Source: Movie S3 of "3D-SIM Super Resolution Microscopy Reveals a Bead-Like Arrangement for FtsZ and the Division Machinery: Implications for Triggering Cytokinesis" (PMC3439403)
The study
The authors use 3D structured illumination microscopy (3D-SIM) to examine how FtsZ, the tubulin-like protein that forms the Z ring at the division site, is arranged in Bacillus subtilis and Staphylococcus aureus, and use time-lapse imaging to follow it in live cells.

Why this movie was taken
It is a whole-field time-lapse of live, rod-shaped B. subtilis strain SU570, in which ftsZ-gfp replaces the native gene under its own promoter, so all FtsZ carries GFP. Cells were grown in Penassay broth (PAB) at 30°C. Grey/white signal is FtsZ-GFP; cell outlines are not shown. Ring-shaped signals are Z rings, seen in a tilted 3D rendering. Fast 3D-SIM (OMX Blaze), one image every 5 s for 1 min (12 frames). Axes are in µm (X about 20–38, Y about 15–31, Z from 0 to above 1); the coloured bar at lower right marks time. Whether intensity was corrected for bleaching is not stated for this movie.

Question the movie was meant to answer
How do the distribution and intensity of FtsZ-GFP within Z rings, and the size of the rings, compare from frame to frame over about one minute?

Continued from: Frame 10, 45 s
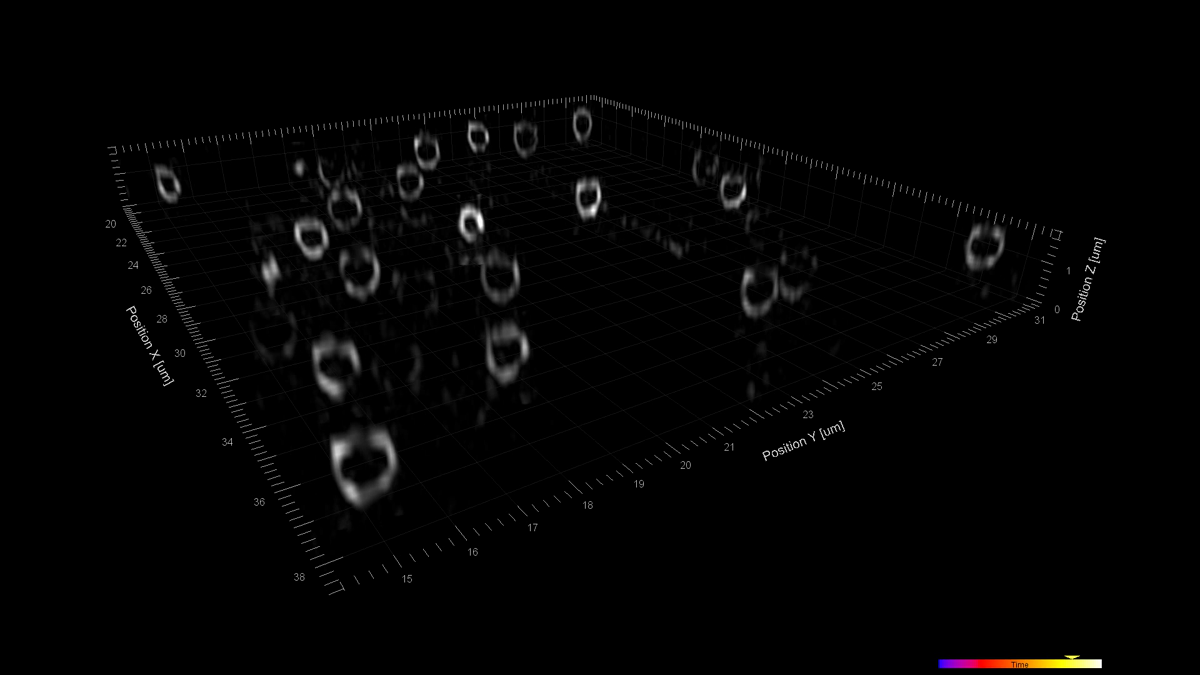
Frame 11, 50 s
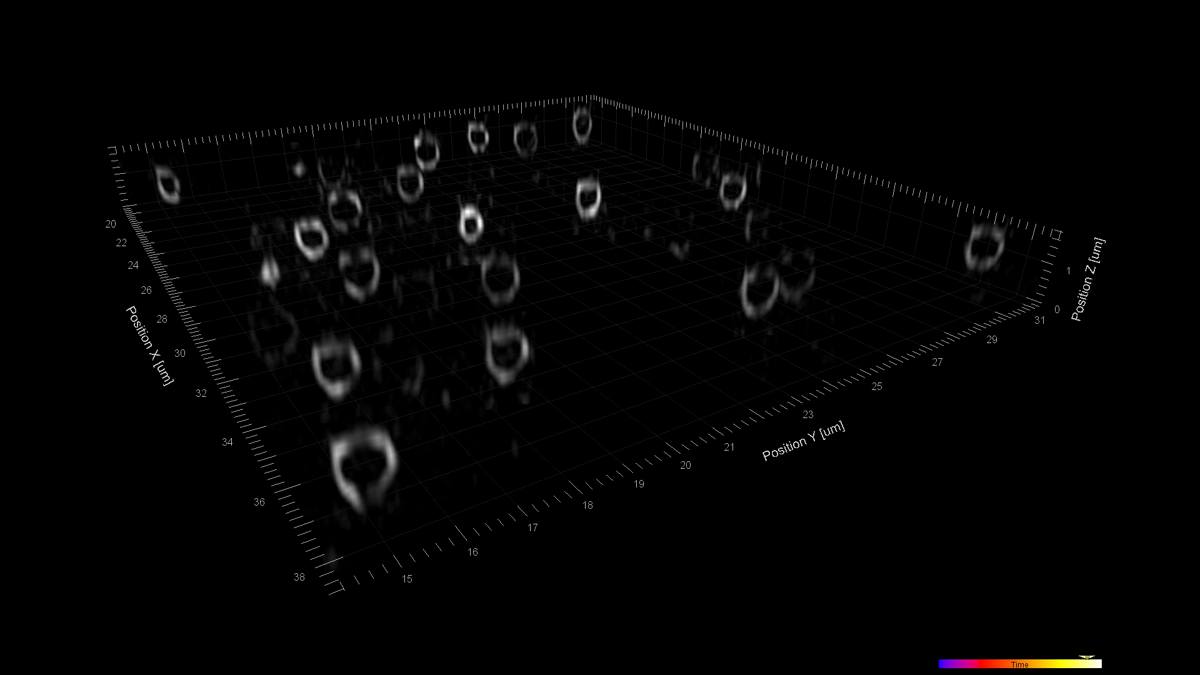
FtsZ has begun to return to the gap in the ring behind the foreground one: a thin, dim arc now bridges the lower right flank to a dense base, and the lower left excess has eased. The bridge is still only about a fifth as bright as the base, so the flank is partly refilled rather than rebuilt. Protofilaments probably regrew or were recaptured there within 5 s, although where those subunits came from cannot be seen.

The foreground ring does the reverse. Its base has opened just right of the lowest point, while FtsZ weakly bridges the previously dim top between the shoulders. Gain and loss within one ring again fit local exchange rather than bleaching, though the top is the less reliable part.

In the compact mid-field ring, the lower right opening has closed and the top has become as prominent as the right side. A break therefore need not commit a ring to disassembly, and none of these rings has measurably narrowed. Several other rings have dimmed more than the field as a whole, which is down about 15% since the start, so mild bleaching probably adds to ring-specific losses.

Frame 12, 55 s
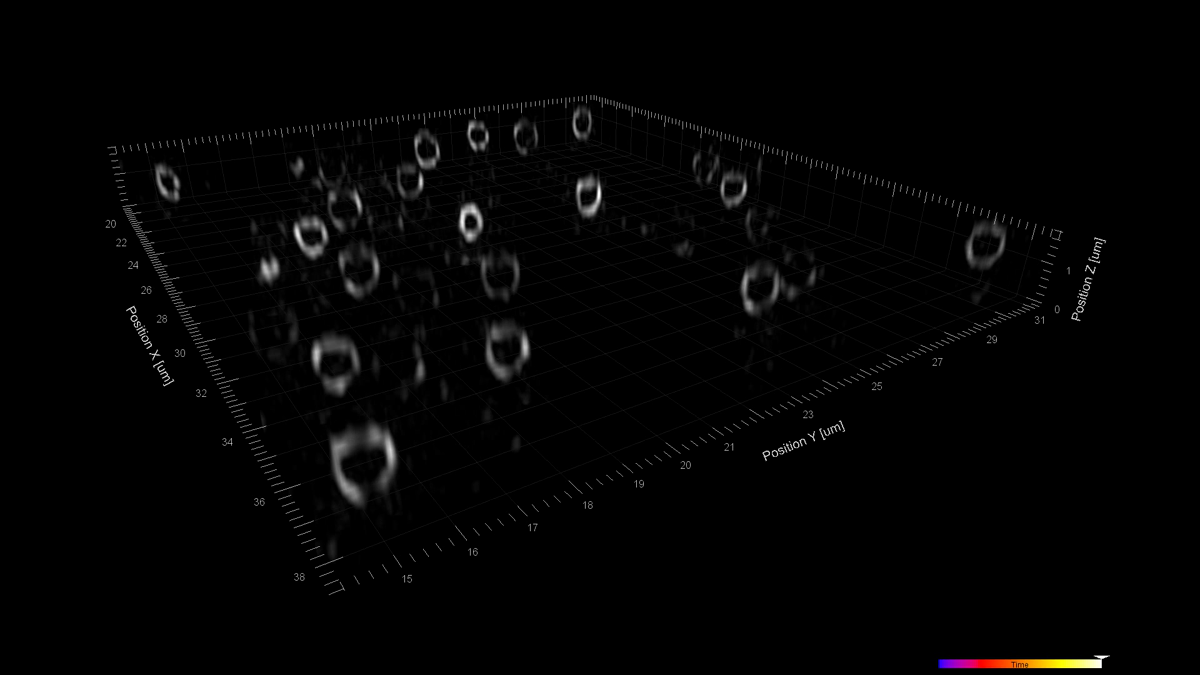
FtsZ ends the minute still rearranging within Z rings of steady diameter. In the ring behind the foreground one, the remodelling switches sides: the lower left flank, dense in most earlier frames, has opened, while the upper left arc has become the brightest part of the ring. The lower right flank stays thin but bridged. Its sparse neighbour regains a bright streak on its right side, so even a faded ring can recover FtsZ signal. The compact mid-field ring has lost its heavy right side and is more even, without measurable narrowing. The foreground ring's basal break persists and is now nearly empty, although its right side stays dense.

Many rings therefore keep a stable overall scaffold while local FtsZ density changes within seconds. That fits patchy protofilaments continually exchanging subunits, rather than a fixed, uniform band. The thin left-hand ring remains a broken outline, where FtsZ loss, noise or bleaching could contribute. Over the last half minute, the dense arc in the ring behind the foreground one moved from the left flank to the base, which treadmilling could produce, but 5 s sampling cannot prove it. Average ring size holds to within a few percent. A ring closing over about 15 min (PMC8079713) would lose only about 6% of its diameter in this time, so slow constriction cannot be ruled out; remodelling simply does not require detectable tightening.

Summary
In each *B. subtilis* cell, FtsZ polymerises under the membrane into a Z ring that recruits septum-building enzymes. From other work, GTP hydrolysis keeps membrane-anchored protofilaments exchanging subunits, with a residence of about 8 s at the septum (PMC10994842). At 0 s many rings were complete or nearly so, but FtsZ lay unevenly around them in dense arcs and dim stretches. That pattern then changed in nearly every 5 s interval. In the foreground ring, the base thickened while the top thinned at 30 s, then the base opened by 50 s. The ring behind it began with a break low on its right flank, nearly closed at 10 s and 20 s, was wide open at 40–45 s and partly refilled at 50 s; at 55 s the opposite, lower left flank opened. Its dense arc meanwhile shifted from the left flank to the base. Several sparse rings broke up and partly re-formed. Complete rings kept their position and, within a few percent, their size. Probably, protofilaments shed and regain subunits locally while the ring as a whole persists; no constriction was demonstrated.

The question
The movie answers it well for distribution and less well for total intensity. FtsZ patterns in neighbouring frames resemble each other moderately (average correlation about 0.4 across eleven rings) and lose that likeness by 10 s, so local patches last about 5–10 s. Opposing changes within one ring at 30 and 50 s, and regained signal elsewhere, cannot come from uniform bleaching. Total signal nevertheless falls about 17% over the movie, very unevenly: the foreground ring keeps about 95%, several others lose a third or more, and the faint left ring loses about three quarters. Mild bleaching plus ring-specific loss is likely, but display scaling prevents a true count of FtsZ. Average ring size stays constant within about 2% after the first frame, and single rings drift by at most several percent. A ring that takes about 15 min to close (PMC8079713) would narrow only about 6% in this time, so slow constriction stays open for individual rings. Reconstruction noise and weaker axial resolution limit confidence, especially in tops and faint rings.

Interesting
First, FtsZ patches may travel. In the ring behind the foreground one, the dense arc moves about 120° from left flank to base between 25 and 55 s, roughly 30 nm/s for a ring 0.9 µm across, near the 27–28 nm/s treadmilling speed in other work (PMC8079713). Across rings, patterns 10 s apart match slightly better when rotated by 20–40° than unrotated. Confidence is low to moderate; image upright cells every second, with and without PC190723, which arrests treadmilling.

Second, the foreground ring's flanks stay relatively dense while its base and top vary. Balanced exchange could maintain them, or orientation could favour them. Confidence is low; image upright cells, add FRAP, use fixed cells to measure reconstruction flicker, and compare a GTPase-defective FtsZ, which should slow true remodelling.

Third, sparse structures behave unlike full rings: the near-corner arc, clear at 15 s, is almost gone by 40 s, and the faint left ring fades steadily, yet the sparse ring beside the gapped one regains a bright arc at 55 s. They may be unstable assembling or disassembling rings, but bleaching or detection limits are equally plausible. Confidence is low; follow them for several minutes at low light with a membrane dye to stage division.

